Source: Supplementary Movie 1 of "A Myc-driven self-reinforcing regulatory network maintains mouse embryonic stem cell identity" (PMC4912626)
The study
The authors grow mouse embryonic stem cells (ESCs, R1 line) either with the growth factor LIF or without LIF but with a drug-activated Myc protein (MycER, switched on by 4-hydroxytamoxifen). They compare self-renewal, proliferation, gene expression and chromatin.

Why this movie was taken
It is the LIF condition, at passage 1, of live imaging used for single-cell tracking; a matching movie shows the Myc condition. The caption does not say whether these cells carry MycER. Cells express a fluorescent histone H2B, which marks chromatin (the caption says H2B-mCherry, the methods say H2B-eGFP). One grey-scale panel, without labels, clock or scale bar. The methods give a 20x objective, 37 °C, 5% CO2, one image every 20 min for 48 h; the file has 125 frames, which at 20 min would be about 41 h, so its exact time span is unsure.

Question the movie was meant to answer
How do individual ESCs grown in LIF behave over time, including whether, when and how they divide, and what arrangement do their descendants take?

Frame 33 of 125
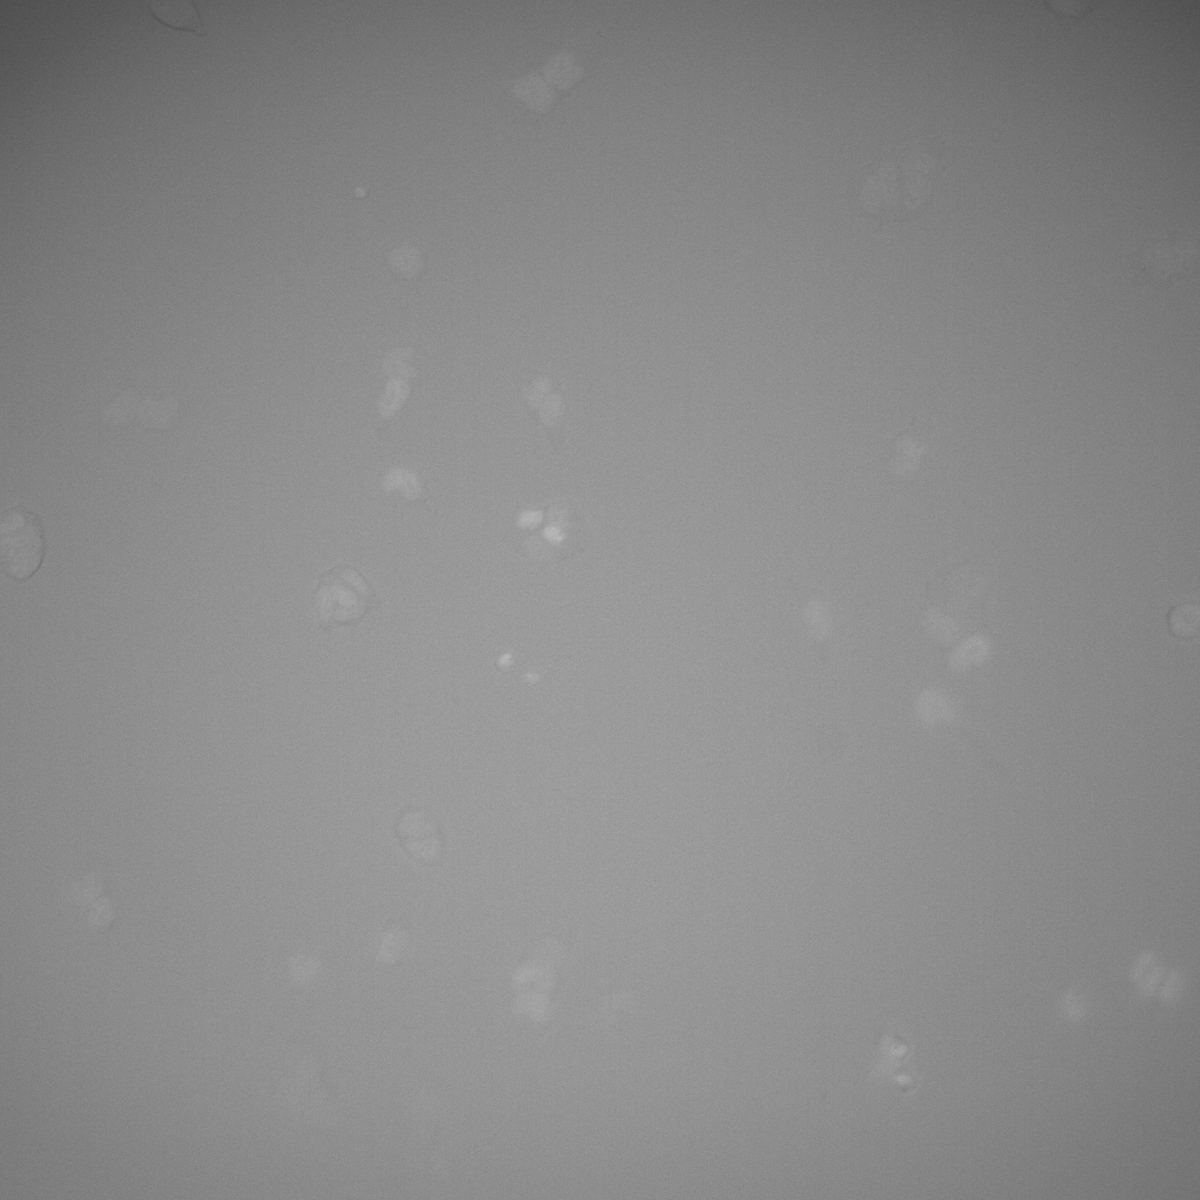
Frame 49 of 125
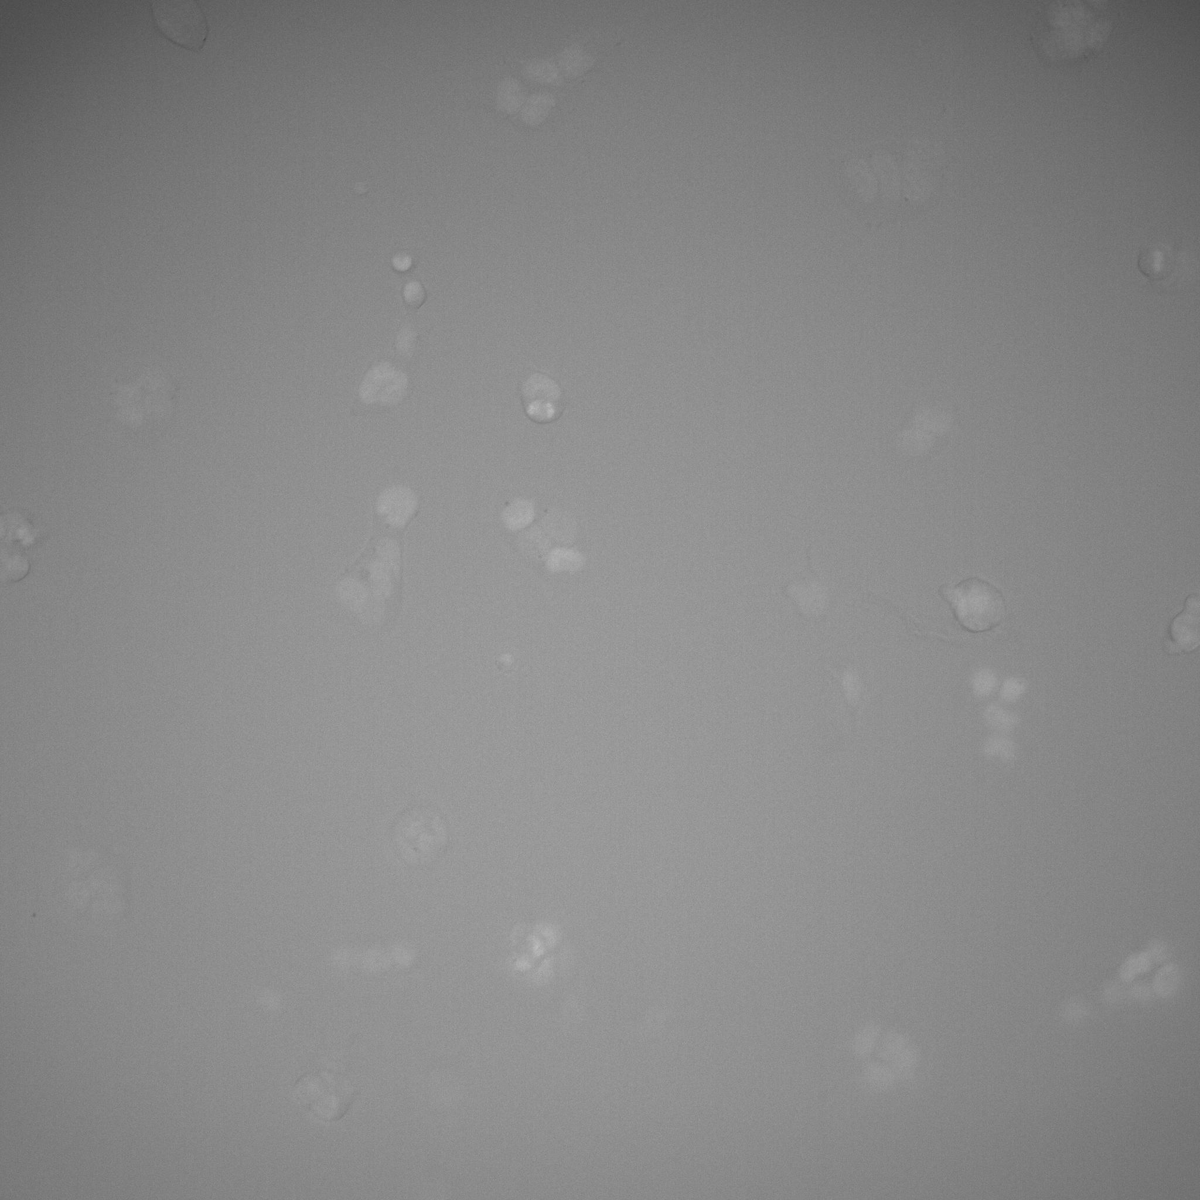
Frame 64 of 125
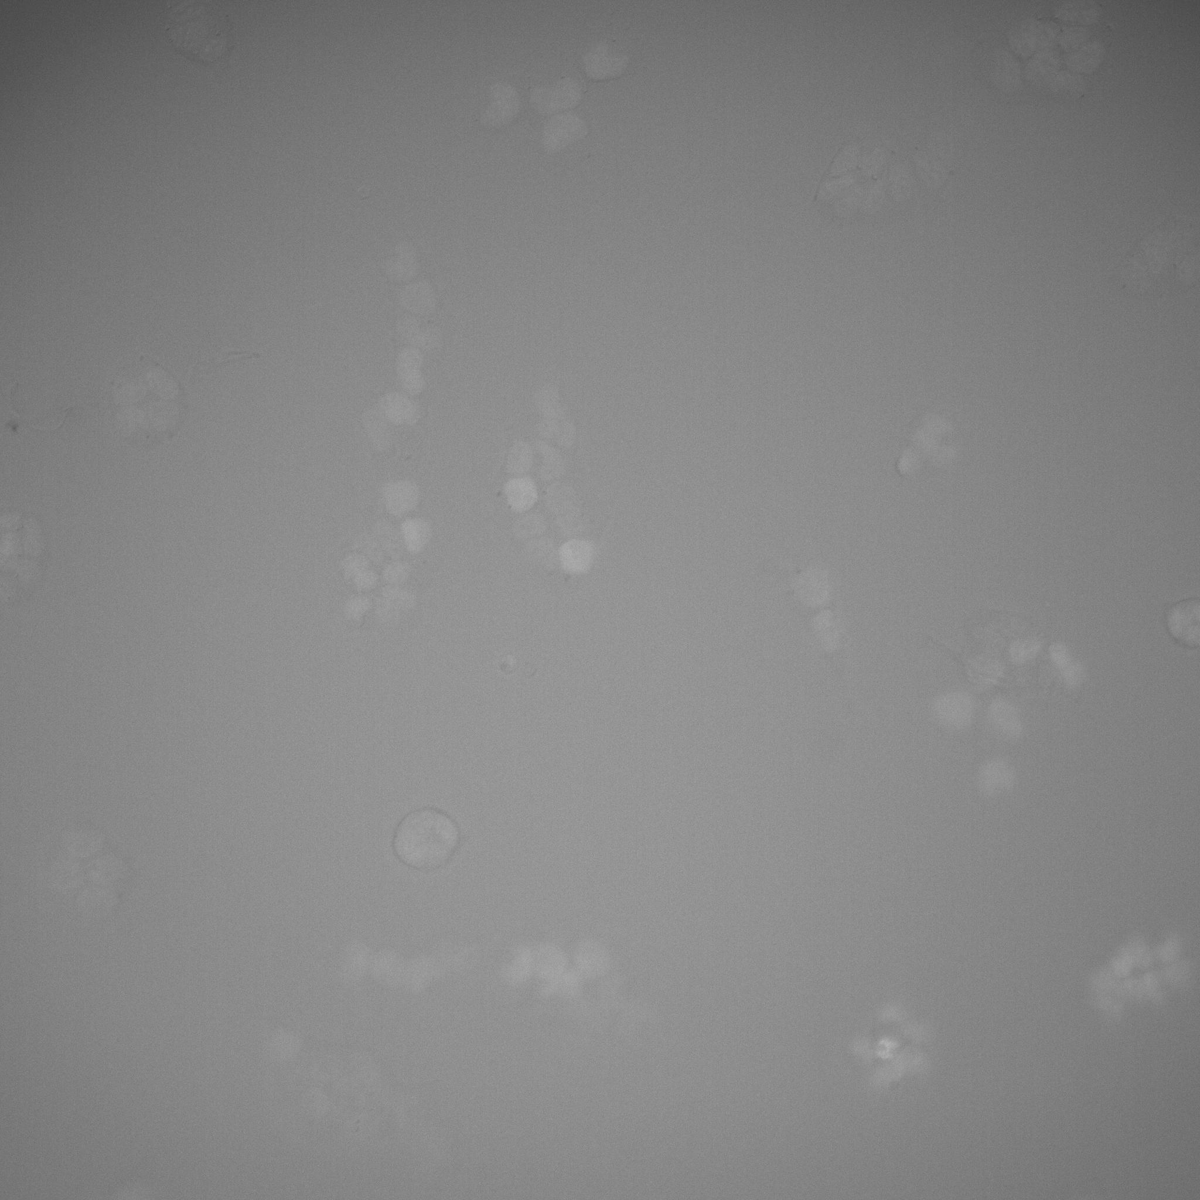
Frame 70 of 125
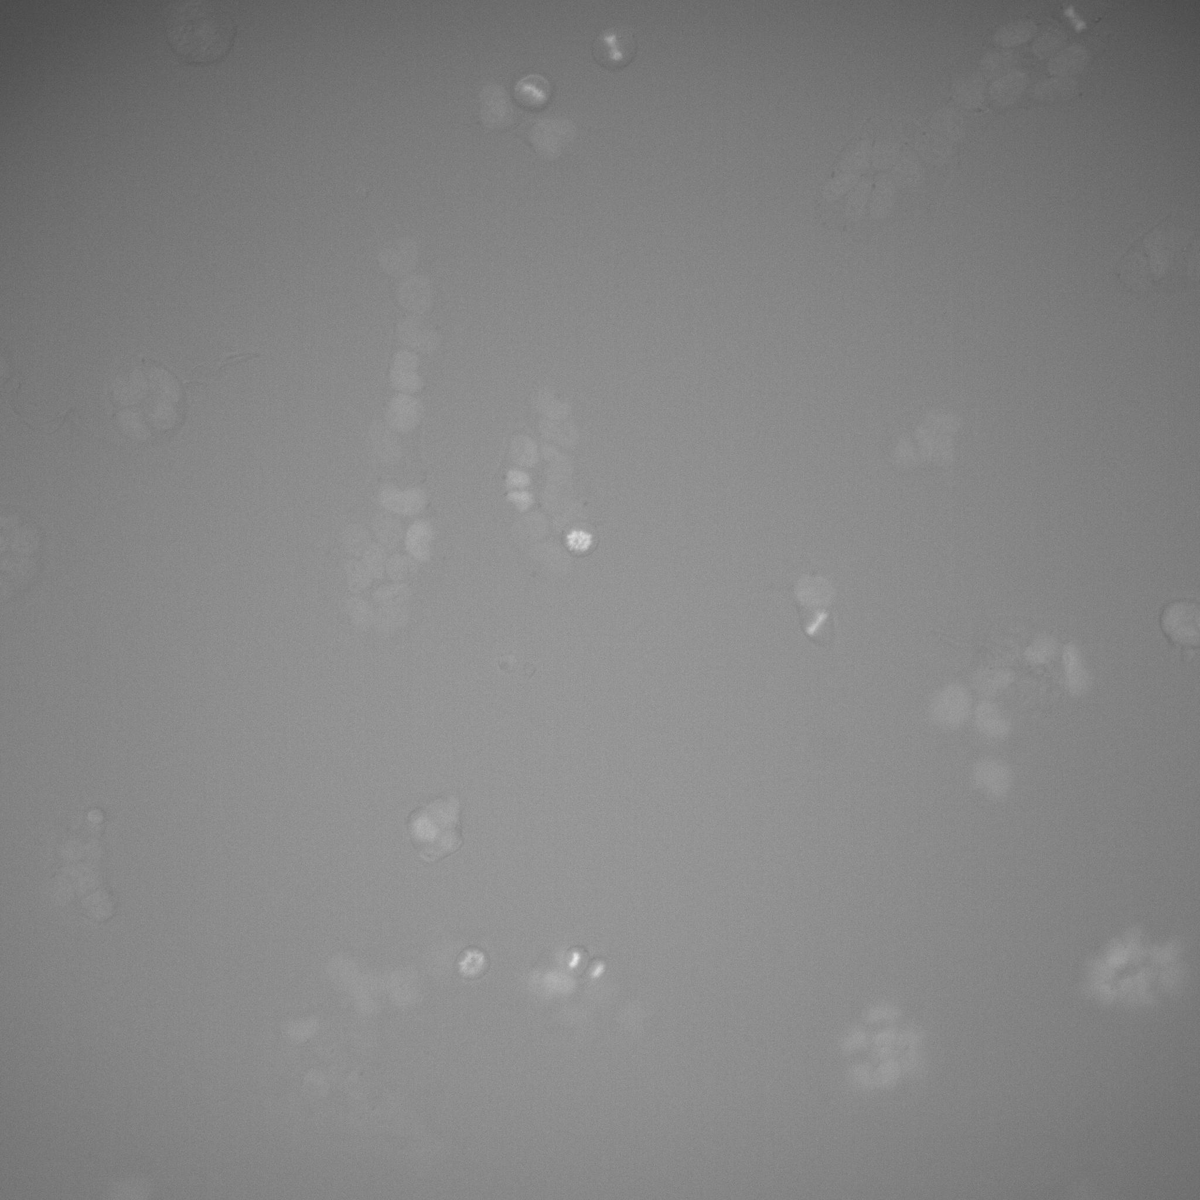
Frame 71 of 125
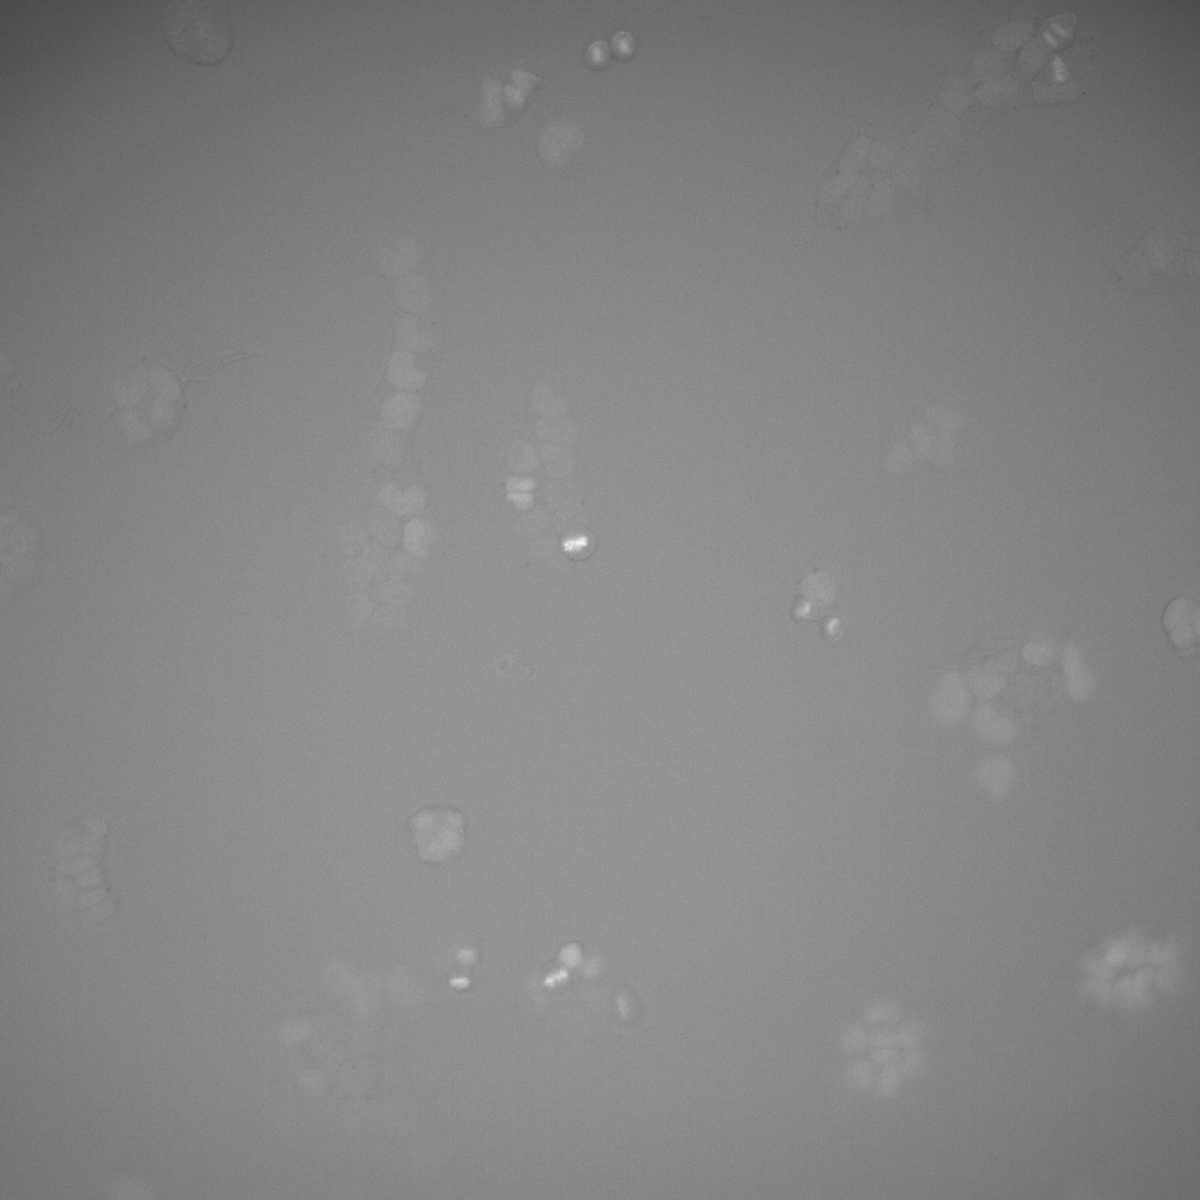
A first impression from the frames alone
Near-synchronous divisions recur with little broadening over successive rounds. The frames show a plate near 32, paired mitoses at 61 with a later one by 64, at least six condensed figures at once in 89, and another dense cluster at 114-119, so rounds are about 26-29 frames apart. Random independent variation in cycle length should widen the spread with each generation, yet frame 89 still has about half of the visible nuclei condensed together. It is established that sister ESCs have correlated cycles. Inference: low variability in cycle length, cousin-level inheritance or weak local coupling must keep the spread narrow. It is a second colony besides the top one with this behaviour.

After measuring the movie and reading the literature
Clonal division waves widen in fourth round
In one mouse stem-cell colony nearly all cells divide within about an hour and a half of each other for three rounds and within about three hours in the fourth; independent cells with very regular cycles would do the same in this colony, though other colonies do not all fit that simple rule.

The descendants of one embryonic stem cell start in phase, and how fast they drift apart shows how variable the cycle is and whether cells influence each other. The first reader saw a colony dividing in waves and judged that they hardly widen.

The waves are real. I staged 30 divisions in four rounds of this one colony: frames 30-32, 60-63, 87-91 and 112-120, with about 20-26 quiet frames between. A blind spot count finds the same bursts. The SD is 1.4-1.5 frames for three rounds and 2.2 in the fourth; the range goes 2, 3, 4, 8. So 'little broadening' is right for rounds 1-3 and fails in round 4, although with one colony constant spread is not excluded (p = 0.11).

No special mechanism is required for this colony. Independent cycles varying by about 4% fit all four rounds; that value was fitted to the same data. What stands out is the small variation: the paper's own LIF and Myc trees vary by 19% and 25%, and the top colony here is broader (SD 0.7, 3.3, 2.9). The tightness is therefore not general. Whether it comes from inherited cycle length is untested, because mother-daughter links were not traced through this colony. Coupling is disfavoured by one neighbouring colony in which the progeny of two founders kept an offset of about 10 frames for three further rounds while touching, though sub-clones in late rounds were assigned partly by timing.

Some results speak against simple independence. From round 1 to 2, spread narrowed in two of four hand-staged colonies (one Myc, one LIF passage 9), was flat in one and grew in one; pooled, independence gives P = 0.008. That rests mainly on one Myc colony (P = 0.25 without it), was chosen after viewing, and weakens to 0.04 with a separate sigma per colony; a more variable first cycle does not remove it (P = 0.02). The paper's trees show no mother-daughter correlation (r -0.04, 12 pairs; 0.05, 10 pairs), and their LIF spread does not grow either (3.5, 2.3, 2.6 h). I keep compensation as a weak lead.

Waves recur in both other movies measured, so they are not special to LIF or passage 1. The paper plots such trees in Supplementary Figs 1b and 8a without discussing synchrony. Shared cycle length among ESC sisters and cousins is published, as is a branching-model test of wave sharpness in human stromal clones. Only the wave widths measured here are new.

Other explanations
1. Compensation (late mothers, fast daughters): round 2/round 1 variance ratio pooled over 4 hand-picked colonies 0.49, about 1.8 expected under independence, P = 0.008. Narrowing in 2 of 4 (M2b 0.07, M3d 0.35), flat in 1 (A 1.1), growing in 1 (C 21.8). Without M2b P = 0.25; with own sigma per colony P = 0.04; colonies were chosen after viewing. Against: mother-daughter r -0.04 (12 pairs) and 0.05 (10 pairs) in the paper's trees; C's late cell (~77) has late daughters (104-105). About 15%.
2. More variable first cycle after plating: doubling its sigma only lifts that P to 0.02, so it does not by itself explain the narrowing.
3. Correlated (inherited) cycle lengths in A: compatible, not tested; counts as a variant of the main explanation, about 10% as a separate cause of the flat rounds 1-3.
4. Local coupling: B keeps its offset. About 5%.
5. Artefact of focus, splicing or detection: plates and anaphases are seen by eye. Under 3%.
6. Founders of A may not be sisters: two bodies at frame 1, relation unknown.

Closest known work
Nearest: PMC9417417 (passages opened): mouse ESC sisters and cousins share cycle lengths, mothers and daughters do not; lost under MEK or FGFR inhibition. Same cell type and phenomenon; differs in measuring correlations, not wave width by round.
PMC7018508 (passages opened): lineage trees including mouse ESCs, correlations up to second cousins, explained by inherited size and cycle speed.
PMC13473582 (opened): human marrow stromal clones with step-like growth compared with an independent branching model, which fails there; synchrony fades with generations. Same analysis, other cell type.
Seen in search only: PMC9822260, PMC12271079.
Left as new: only the numbers for wave width by round in these ESC colonies.

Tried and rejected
Splices, frozen frames, brightness jumps: none. Automatic spot counts were not used for SDs because they double-count anaphases and pick up bright interphase nuclei and debris. The first five-movie detector run gave no output; redone for movies 1-3. Other colonies were left out of the spread analysis for mixed founders or crowding. Pooled narrowing test (P = 0.008) depends on one colony (0.25 without it) and on post hoc choice. Mother-daughter compensation in the paper's trees: none seen. Full lineage tracking of every colony and of movies 4-5 was not done.

